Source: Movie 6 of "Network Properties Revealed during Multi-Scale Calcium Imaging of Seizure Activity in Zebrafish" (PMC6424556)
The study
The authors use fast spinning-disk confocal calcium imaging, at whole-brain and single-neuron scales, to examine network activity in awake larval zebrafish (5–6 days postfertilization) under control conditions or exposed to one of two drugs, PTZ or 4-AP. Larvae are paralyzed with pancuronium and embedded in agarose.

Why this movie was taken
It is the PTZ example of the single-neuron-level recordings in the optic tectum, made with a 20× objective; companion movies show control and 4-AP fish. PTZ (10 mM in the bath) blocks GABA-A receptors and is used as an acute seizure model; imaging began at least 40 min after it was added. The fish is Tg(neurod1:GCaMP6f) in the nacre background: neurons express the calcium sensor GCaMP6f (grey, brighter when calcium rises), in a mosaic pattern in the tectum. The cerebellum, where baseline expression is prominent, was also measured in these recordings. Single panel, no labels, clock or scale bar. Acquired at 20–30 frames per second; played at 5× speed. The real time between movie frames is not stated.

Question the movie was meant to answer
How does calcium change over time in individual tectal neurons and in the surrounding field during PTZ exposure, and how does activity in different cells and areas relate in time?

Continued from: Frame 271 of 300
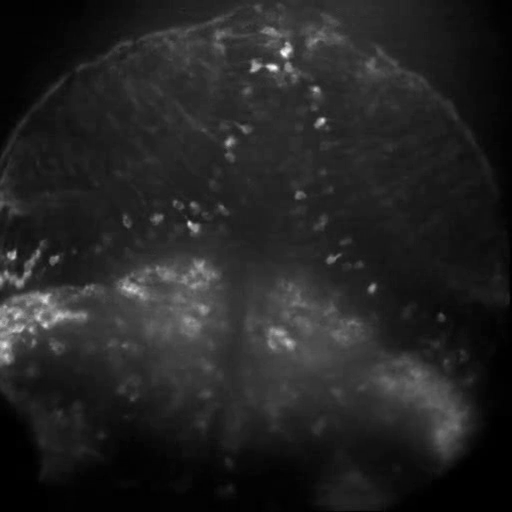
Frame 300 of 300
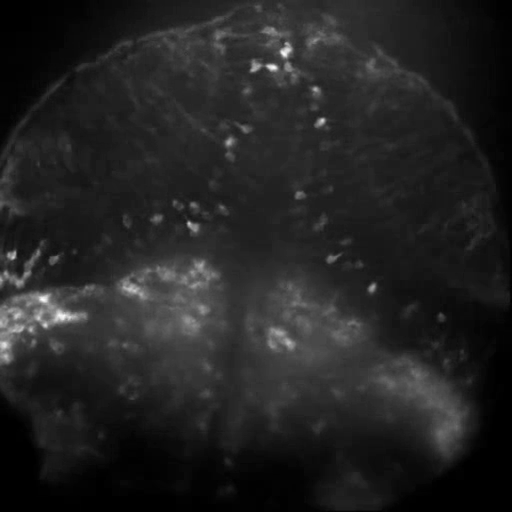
The lull breaks up into small, separate events rather than another regional discharge. In the lobe opposite the first patch, the far lateral neuropil lights as a mesh of fine branches from frame 288, peaks at 291 to 293 and weakens by 300. Two caudolateral somata nearest the cerebellum in that lobe step up with it at 288 to 289, one only slightly, so they may supply some of the active arbors, alongside incoming axons or out-of-plane cells.

From 291 to 295, a few lateral cerebellar cells on the sharper side brighten by about 40%, then decline slightly, while the rest of the cerebellum stays near its settled level. A patch then lights at frame 296 in the lateral neuropil of the first patch's lobe and holds through 300, too late to follow its decay. This order could reflect weak coupling between regions or independent events. The caudal cluster's lateral neighbour dims steadily, consistent with a single burst followed by slow somatic clearance.

Over this recording, GABA-A block therefore permits one broad, staggered tectal–cerebellar discharge among many local events, without holding the network in continuous synchrony.

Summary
Tectal neurons exchange signals through laminated neuropil, while GABA normally restrains recurrent excitation. With GABA-A receptors blocked by PTZ, this network mostly produces local events, plus one broad discharge. About twenty local events occur, each a patch of neuropil or a neuron's process, often with one or several nearby somata. A few coincide with rises in single cerebellar spots (34–37, 58, 165–172, 186–190). From frames 82–84 the oblique neuron and cells in both lobes rise, then caudal neurons (84–88), and both cerebellar sides step up together at 86. Deep tectal neuropil joins in both lobes from 93–98 and peaks near 104–107 at roughly three to four times its earlier level. Many periventricular somata about double, part of that being haze. The cerebellum crests slightly later, near 109–110, where brightness clips. It is still about a quarter above its starting level at 168 and close to it at 300. Local events continue during recovery. Adaptation, transmitter depletion or spared inhibition probably ends the discharge. Real durations cannot be given.

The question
The movie answers it partly. Calcium rises quickly in tectal neuropil and fades quickly, whereas somata often retain signal longer. Most events involve one small ensemble (frames 19, 62, 164, 237, 291), sometimes with a second patch in the other lobe within the same few frames (15–19, 141–143, 227). During the discharge, both lobes and both cerebellar sides rise within overlapping periods, but in staggered order: tectal neurons (82–88), cerebellum (from 86), deep tectal neuropil (from 93–98), a tectal peak (104–107), then the cerebellar peak (109–110). In the control companion movie, whole-field signal varies by only about 6%, against about 2.6-fold here. Its tectum shows only a handful of patches in twice as many frames, though its expression and view differ. Its two cerebellar sides already rise and fall together, by up to about a quarter, so bilateral cerebellar timing is not specific to PTZ; the size of the discharge and tectal recruitment are what stand out. Clipping, mosaic expression and out-of-focus light limit exact timing, and one discharge in one fish cannot establish a repeatable sequence.

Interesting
First, the discharge favours a deep tectal lamina in both lobes (98–122), while superficial neuropil shows mostly local patches. Shared input or recurrent tectal processes could explain this; deep laminae in larvae receive non-retinal as well as some retinal axons (PMC5777135). The pattern is clear; its source is uncertain. Lamina-specific axonal calcium sensors, combined with silencing of periventricular neurons, could separate them.

Second, patches ignite in neighbouring territories of one lobe (121, 141, 152, 161, 195), and many carry nearby somata. They may be the compact assemblies that tectum forms spontaneously, which do not need the retina (PMC6021757), made more frequent by PTZ, or they may be retinal or weakly linked events. The events are clear, but their linkage is a guess. Removing an eye, imaging retinal terminals, and comparing many intervals with shuffled timing would test this.

Third, the neuron with the oblique process rises early (83), again near the crest (107), then without a regional discharge (130). It could be unusually excitable or strongly driven, rather than a trigger. I am fairly confident of the repeated rises, but not of any causal role. Repeated recordings, patch-clamp and single-cell ablation could test it.

